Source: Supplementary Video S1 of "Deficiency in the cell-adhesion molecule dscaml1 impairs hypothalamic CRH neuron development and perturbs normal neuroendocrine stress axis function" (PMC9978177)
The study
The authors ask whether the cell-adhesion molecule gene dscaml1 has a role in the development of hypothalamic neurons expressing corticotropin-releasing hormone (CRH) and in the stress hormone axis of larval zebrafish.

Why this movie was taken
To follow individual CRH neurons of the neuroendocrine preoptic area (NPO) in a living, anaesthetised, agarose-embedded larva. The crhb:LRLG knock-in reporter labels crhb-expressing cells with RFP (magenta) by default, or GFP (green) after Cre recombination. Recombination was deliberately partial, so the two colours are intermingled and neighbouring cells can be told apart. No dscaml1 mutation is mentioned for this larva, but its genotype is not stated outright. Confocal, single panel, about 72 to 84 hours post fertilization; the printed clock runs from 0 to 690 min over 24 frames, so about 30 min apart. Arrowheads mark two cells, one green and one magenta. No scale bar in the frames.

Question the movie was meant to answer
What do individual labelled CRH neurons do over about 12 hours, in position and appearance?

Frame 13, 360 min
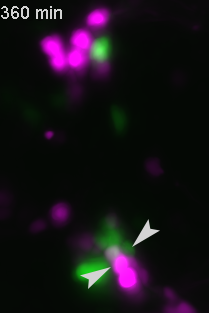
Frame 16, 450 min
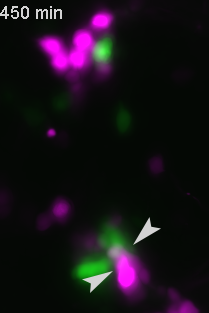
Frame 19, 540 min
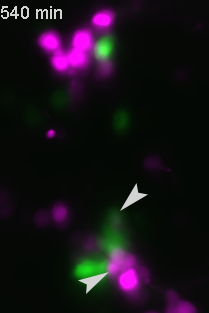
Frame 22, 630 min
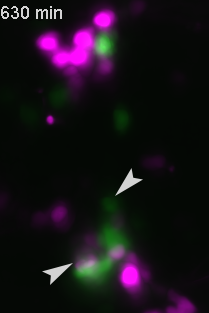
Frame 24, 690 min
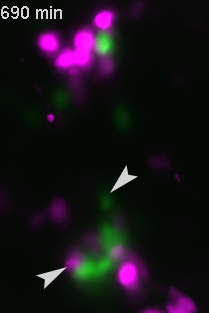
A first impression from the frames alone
The faint GFP neuron dims, leaves its place and ends as a small uneven body. The soma fades to a granular crescent by frame 16, is displaced by frame 18, lies at the tip of the GFP cells in frame 19, stands apart as a small oval in frame 20, and is small and irregular by frame 24. Neighbouring GFP somata hold position. Death with carriage is one explanation. Active migration of a young, weakly expressing neuron is a real alternative, because this cell never forms a clear ring and its faintness limits tracking.

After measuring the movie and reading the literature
Arrowed green stress-hormone neuron leaves its cluster
One faint green stress-hormone neuron, in one fish, stays put for about eight hours and then moves roughly 16 micrometres out of its cluster; the source paper already shows this and says such cells are probably dying and carried off by microglia, but death and carriage are not visible in this film.

One faint green CRH neuron in one larva leaves its cluster. That part is real. Whether it died is not shown, because this fish has no death marker, no nuclear marker and no labelled microglia.

For 17 of 24 frames the neuron stays almost still, with a median step of 2.3 px. It then makes two large moves, 16 and 22 px relative to a nearby stationary cell, and finishes 50 px away, about 16 um by the published scale bar. Local tissue wanders by up to 9 px, so the smaller later steps carry little meaning. The weak point is frames 18-19, where the cell moves more than its own diameter and touches a dim neighbour. I tested for a swap: the old site is empty in frame 19 and a tip body remains in six of six later frames. This favours one continuous cell, but the dim neighbour was not resolved in frames 15-18.

The reader's other claims are mixed. The soma is briefly narrow in frames 17-18, as described, and local contrast is low in frames 16-18. It is dimmer afterwards in raw brightness, but local contrast partly recovers, neighbour glow inflates the earlier values, and an unmarked stationary cell also dims. The final body is not measurably smaller: width 13.7 px before, 15.5 px after. It is lobed in frames 22 and 24, yet speckle occurs earlier too, and the images were denoised by software.

The most likely cause is removal of a dying cell by a microglial cell. Both arrowed cells leave at about the same time, in different directions, although the authors picked them for leaving. In Video 2, one labelled microglial cell takes one marked green neuron out of the cluster within 15 min. Other work shows that zebrafish microglia transport engulfed neurons. Against a simple match, the Video 2 remnant is nearly gone within one further frame, whereas this body stays visible for at least two hours at similar size. A corpse not yet digested would fit; so would a living neuron migrating.

The paper already shows this very cell in Fig 5H-H'' and calls such cells 'likely dying cells being carried away by microglia', with engulfment in three of five animals. What is added is a measured caution: departure is seen, death and carriage are inferred. Interest is low.

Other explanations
1. Active migration of a living, weakly expressing neuron (about 18%). For: similar apparent size afterwards, retained GFP, peak about 0.2 um/min. Against: long still phase and sudden start; backward moves at 20-21 and 23-24 (about 6-7 px relative, a check, close to local noise, so weak); no leading process seen, though a faint one could be missed. Not excluded.
2. Track swap with the dim tip cell (about 8%). For: 30 min sampling, merging in frame 19, tip cell undetected in frames 15-18. Against: already displaced in frame 18; old site empty in frame 19; a tip body remains in 6 of 6 later frames.
3. Passive squeezing out by tissue growth or neighbour rearrangement, with the cell alive (about 3%). Not tested separately.
4. Stage drift or focus making the displacement (about 1%): the move survives subtraction of a nearby cell. Artefact remains a serious explanation of texture and of part of the dimming: images were pre-processed with Denoise.AI and neighbour glow is strong.

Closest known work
Nearest: PMC9978177 (opened; source): same cell, movie and explanation. Left as new: only the measurements (track, no final shrinkage, GFP persistence), a caution rather than a discovery.
PMC9674339 (opened, passages): zebrafish microglia engulf apoptotic neurons, about 70% at branch tips, and carry phagosomes to the cell body. Differs: optic tectum, labelled microglia and apoptosis reporter.
PMC4553390 (opened, passages): microglia engulf laser-ablated spinal neurons in about 27 min and AnnexinV material is transported away over about 2 h. Differs: induced death, spinal cord.
Mazaheri et al. 2014 was not opened; known only from citations in these papers.

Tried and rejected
Drift: rejected. Steady fading: not supported, as local amplitude recovers partly after frame 18, though raw brightness falls. Final shrinkage: not found by FWHM or edge area; the area method merged cells in frames 3, 4, 11, 12 and 19. Swap test: run, favours one continuous cell but is not decisive. Unlabelled phagocyte shadow in a stretched display: none seen, but there was no positive case to show the method could see one, so it does not count. Deformation of the magenta tip cell: longer in frames 20 and 22, but segmentation failed in 19 and 21, not used. Searches on CRH and preoptic neuron migration returned no direct report in titles or openings; this is not proof that none exists.

